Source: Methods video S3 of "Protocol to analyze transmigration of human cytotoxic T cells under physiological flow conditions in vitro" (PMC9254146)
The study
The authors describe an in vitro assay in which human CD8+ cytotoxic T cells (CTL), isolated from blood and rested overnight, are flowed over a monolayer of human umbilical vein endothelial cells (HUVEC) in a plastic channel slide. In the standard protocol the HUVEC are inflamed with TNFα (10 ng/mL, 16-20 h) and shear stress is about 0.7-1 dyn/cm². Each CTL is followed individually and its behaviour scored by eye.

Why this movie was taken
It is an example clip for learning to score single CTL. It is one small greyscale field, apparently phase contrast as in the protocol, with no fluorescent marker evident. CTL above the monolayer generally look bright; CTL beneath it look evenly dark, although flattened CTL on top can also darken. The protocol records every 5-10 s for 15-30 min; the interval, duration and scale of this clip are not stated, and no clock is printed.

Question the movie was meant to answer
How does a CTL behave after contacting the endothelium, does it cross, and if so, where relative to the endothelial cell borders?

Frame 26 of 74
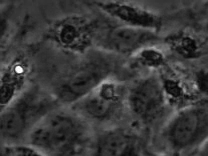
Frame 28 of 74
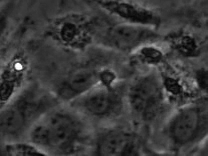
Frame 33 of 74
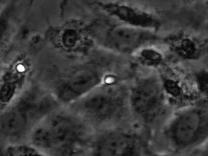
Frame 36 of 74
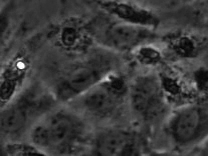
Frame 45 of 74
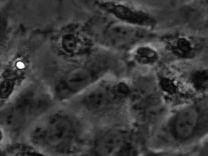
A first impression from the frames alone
The CTL appears to cross at a corner of the endothelial cell, probably close to where three cells meet. The bright remnant in frame 36 lies at the sharp apex of the landing cell. In frames 40-53 two of that cell's pale borders turn or converge there, near the upper neighbour and the side neighbour. The notes call this the end of a seam. A multicellular corner is a more specific reading. In other work, tricellular corners are favoured sites for neutrophil crossing, where junctions are built differently. The CTL had already crawled close to other stretches of border (frames 10, 18) without crossing there.

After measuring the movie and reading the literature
T cell crosses at an endothelial cell's corner
In one movie, one human killer T cell that had wandered over a blood-vessel lining cell went under it at that cell's sharp corner, but the movie cannot show whether three cells meet exactly there, and one crossing cannot show a preference for corners.

The first reader said that the followed killer T cell crosses at the sharp corner of the endothelial cell it landed on, probably near a three-cell meeting point, after touching other borders without crossing. Two tests this needs, a junction label and many scored crossings, are not available. The test that could be run, for a third border at the corner, was negative in nine of ten time windows.

The location is right, for one T cell of one. After drift correction the T cell is bright on the apex of the landing cell in frames 32-34. In frame 35 a bright part still sits on the apex while a dark part lies inside the cell's outline. By frame 36 the body is evenly dark with a bright remnant at the apex. It stays dark, unlike the false positive in another movie. Just before, it had moved over the seam onto the neighbour with its tail behind, then went back under the cell it had left.

The three-cell claim is weaker. The long seam bends at the apex; a border then runs right and meets the side border 15-20 pixels away, just over one T cell diameter. That second point is the clearest meeting of several borders. A thin pale streak rises from the apex and may be a third border, but it is rarely stronger than random lines. The T cell also touched the side border near that clearer point around frames 9-11, without crossing (by eye).

Preference cannot be judged. Between 28 and 36% of this cell's border lies within 5 pixels of some corner, and 67-79% within about one T cell diameter. In the overview movie none of seven crossings was at a clearly resolved corner: two followed seams, two showed no seam, three were in crowded areas. The one transcellular example shows no corner either. Incomplete borders make these an unfair test, but they give no support.

The source paper labels this clip paracellular, on a nearby endothelial junction, and has no corner class in the passages and figures examined. Corner crossing is established elsewhere: mouse CD4 T cells use tricellular contacts of brain endothelium more than a random model predicts, and that paper cites neutrophils and monocytes doing so on HUVEC. The turn back resembles neutrophils at junctional flaps on HUVEC. Nine searches found no corner count for human CD8 T cells.

In sum: a real corner entry, seen once. 'Close to' three cells is fair, 'at' is unproven, and cause and preference are untested.

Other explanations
1. Plain two-cell border that bends at A, with the three-cell point at B. For: the borders A to B and the side border are clear; the streak at A fails the null test in 9 of 10 windows. Against: the streak is seen at nearly the same place (x about 107-112) in most windows to frame 58. About 0.5.
2. Chance. On the hand-read outline 5-7% of the border lies within 5 px of A, but 28-36% lies within 5 px of any of the five corners and 67-79% within 13 px, about one CTL diameter. The feature was also chosen afterwards. Chance is not excluded as the whole account of the position.
3. Site set by an overlapping junctional flap rather than a vertex. For: the CTL overshoots the seam and dives back under the landing cell, like the turn described for neutrophils on HUVEC. Against: no membrane label; untested. About 0.3, compatible with 1 or with a vertex.
4. Transcellular entry through a thin edge beside the junction. Against: polarised crawling beforehand and entry on the seam. About 0.12.
5. Flattening on top, not crossing. Against: compact even dark body that persists. About 0.03.

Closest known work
Nearest, PMC8121105 (opened, passages read): CD4+ T cells under flow on mouse brain endothelium; 60% crossed at tricellular contacts by electron microscopy under low inflammation, about 40% of T cells in live VE-cadherin-GFP imaging, against under 25% in a random-location model. Same: T cell, flow, corner entry. Differs: mouse CD4 cells, brain endothelium, labelled junctions, many events, a null model. It also says neutrophils and monocytes preferentially cross tricellular contacts of cytokine-stimulated HUVEC (citing Burns 1997, Winger 2014) and that leukocytes do so in cremaster vessels (Wang 2006; Sumagin and Sarelius 2010); those four were not opened.
PMC8437435 (opened): neutrophils on TNF-treated HUVEC under flow; half move along a junction before crossing, about 40% turn and exit under the cell they had crawled on; sites are asymmetric junctional flaps. Same endothelium and a similar turn; different leukocyte.
PMC11294460 (not opened; abstract opening only): dendritic cells prefer multicellular junctions of lymphatic endothelium.
PMC9254146 (source, opened): paracellular label, no corner class.
Left as new: only the leukocyte and endothelium pairing (human CD8+ CTL on HUVEC), in one unlabelled event.

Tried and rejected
Automatic tracking of the apical CTL failed in frames 6-26: overlays show it outlining nuclei and halos, so its early distances were discarded and earlier contacts rest on eye alone. A first mmc1 crossing detector returned mostly crawlers and passers-by; its list was not used as a count. A second found real crossings but also a crawler, so only crossings seen by eye were counted. Ridge filtering showed a streak at A, but the matched-line test did not support it as a border. No vertex statistics were attempted in mmc1, where borders are incompletely visible. Correction to the first version: nine literature searches were run, not ten, and seven mmc1 crossings were seen, not five.

